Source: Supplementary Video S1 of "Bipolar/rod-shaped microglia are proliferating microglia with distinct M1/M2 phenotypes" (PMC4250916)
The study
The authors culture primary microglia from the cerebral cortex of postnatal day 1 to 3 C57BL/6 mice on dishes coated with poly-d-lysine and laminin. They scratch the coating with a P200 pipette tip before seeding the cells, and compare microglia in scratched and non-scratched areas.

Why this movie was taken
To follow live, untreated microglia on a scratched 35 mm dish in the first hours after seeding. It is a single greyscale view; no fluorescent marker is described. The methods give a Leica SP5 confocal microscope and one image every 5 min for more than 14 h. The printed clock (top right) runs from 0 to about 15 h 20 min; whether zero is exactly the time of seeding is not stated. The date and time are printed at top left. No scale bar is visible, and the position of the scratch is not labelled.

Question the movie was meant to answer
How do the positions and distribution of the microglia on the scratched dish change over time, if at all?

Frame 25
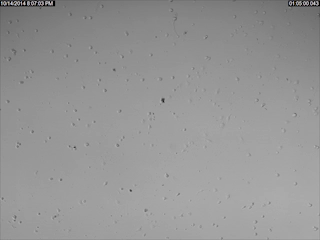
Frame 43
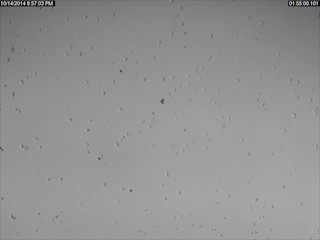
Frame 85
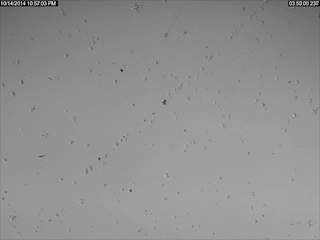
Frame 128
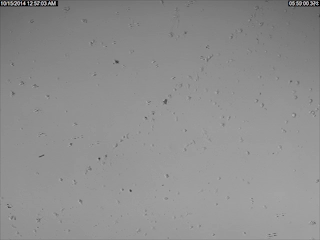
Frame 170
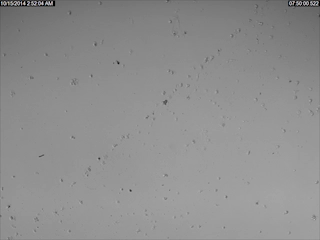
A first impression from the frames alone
Scattered microglia become a narrow file, filled mostly from one side and early. Seen: no band stands out at clock zero. By about 01:30 one diagonal strip is fuller than any other of its width (about 15 bodies at the start, about 25 by 01:55, about 33 at the end), and single cells, pairs and clumps are seen arriving from the left and stopping there. Inference: a line-shaped adhesive change or groove edge traps cells that pass freely over the ground upstream. The file is about one cell wide, narrower than one would expect if the whole bare track of a P200 tip held cells, so one edge or a ridge may be the trap. Long-range attraction is not needed. The scratch is not marked.

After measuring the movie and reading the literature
Drifting microglia may catch on scratch edge
In this movie the line of microglia looks like the near edge of a wide track that holds cells still, and loose cells on both sides drift the same way, so that on the far side 20 of 21 move away from the track, which does not fit cells being attracted to the scratch.

What could not be tested comes first: there are no beads, fixed cells, rotated dish or unscratched dish, and the scratch is not marked in Video S1. The cause below is therefore inferred, from one field.

The observation is right. Scattered microglia become one diagonal file. A 10-px strip holds 11.4 bodies at the start, 16.2 by about 2 h and 23.0 by 8 h, and rises from 236th of 4,149 possible strips to 1st by 3 h. About 40% of the gain comes by 2 h, so 'early' is only partly right. Fifteen tracked cells came from the left and reached the file; 0 of 15 passed through. Most new residents have no tracked origin.

The reader missed what lies behind it: a band about 120 px wide in which cells hardly move from the start (0.1-5% of steps, against 12-44% outside), ending at a second boundary. The simplest reading is that this band is the pipette track and the file its upstream edge. In the sister movie the paper's Figure 3 also marks the populated side as scratched. So an edge trap without attraction is supported, but the idea that the bare track does not hold cells is probably wrong. An added ridge is not excluded.

What brings the cells? The paper says active migration. Attraction predicts opposite movement on opposite sides. Instead 90 of 97 displaced left tracks go toward the file, and 20 of 21 far-side tracks go away from the band; none of the far-flank tracks entered it. The flanks share a heading that turns with time in four of five periods (time-permuted p = 0.006). A rigid speck of debris moves too, then sticks. This fits passive drift; convection or tilt are guesses. Detected density began equal in the band and on the left; the left lost two thirds and the band interior did not gain.

Against this: early headings are scattered, the heading trend per step is weak (r = 0.23), and late counts suffer from fading contrast. Video S2 gives only partial support. Distant cells share a heading that swings over 5 h (30 pairs, p = 0.004, exploratory), but it forms no file, mobility outside is patchy, and 21 of 30 outside tracks approach the scratch, as attraction would also predict.

The same group wrote that cells are attracted to scratch edges, and flowing cells follow adhesive edges elsewhere. What is new is the far-side and one-sided evidence in S1. Beads or fixed cells on a rotated dish would decide.

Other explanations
1. Active migration attracted by the scratch (paper's claim), about 12%. For: left cells arrive and stop; S2 outside tracks 21 of 30 toward. Against: S1 far side 20 of 21 away, shared heading, 0 far-flank tracks entering the band, moving debris (1 item). A mirrored far-flank heading would give cosine 0.25 rather than the measured 0.65: a modest gap.
2. Undirected active crawling with trapping on a stickier track (no attraction, no drift), about 10%; it may add to the early phase. For: scattered early headings. Against: straight shared late paths, resultant 0.94 and 0.99.
3. A separate groove, ridge or coating pile-up at that edge, about 25%, as an addition rather than a replacement. For: file one cell wide, and S2's edge has no file. Against: the ground behind it also holds cells still. Not testable without an image of the surface.
4. Stage drift, splicing, compression as the cause: excluded; registration 0.2 px, band cells stay put. Fading contrast does bias late counts: with the high threshold the band falls 39>26, with the low one 78>67.
5. Proliferation: unlikely for a rise within 2-8 h with arrivals seen; not measured.

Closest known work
PMC4917827 (opened by passages; same group, 2016) is nearest: it says the earlier live imaging showed microglia 'attracted to the edges of the scratches', and suggests laminin sensing and tiny grooves. Same: edge as the site. New here: which edge, one-sided filling, and evidence that the far side moves away. 
PMC4250916 (source, opened): same movies, accumulation read as active attraction. 
PMC5415568 (opened by passages): review repeating 'actively migrated'. 
PMC3110418 (opened by passages): HL60 cells under imposed flow track along edges of receptor stripes; same principle of flow-carried cells meeting an adhesive edge, different cells, force and outcome. 
PMC6706139 and PMC8700135 (abstracts only): suspension cells leaving the view; sampling errors in immune tracking. 
Eight searches found no drift reading of this assay; not exhaustive.

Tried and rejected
File as the whole scratch: rejected by the still band. Frames as independent samples: rejected. 'Movers' inside the band: mostly tracker jumps between neighbours (plot), not used. Late fall inside the band as departure: rejected, depends on threshold. My earlier statement that S2 repeats the mechanism fully, with a sharp edge: withdrawn after measurement. File in S2: looked for, not found. Micrometres in S1: no scale bar.

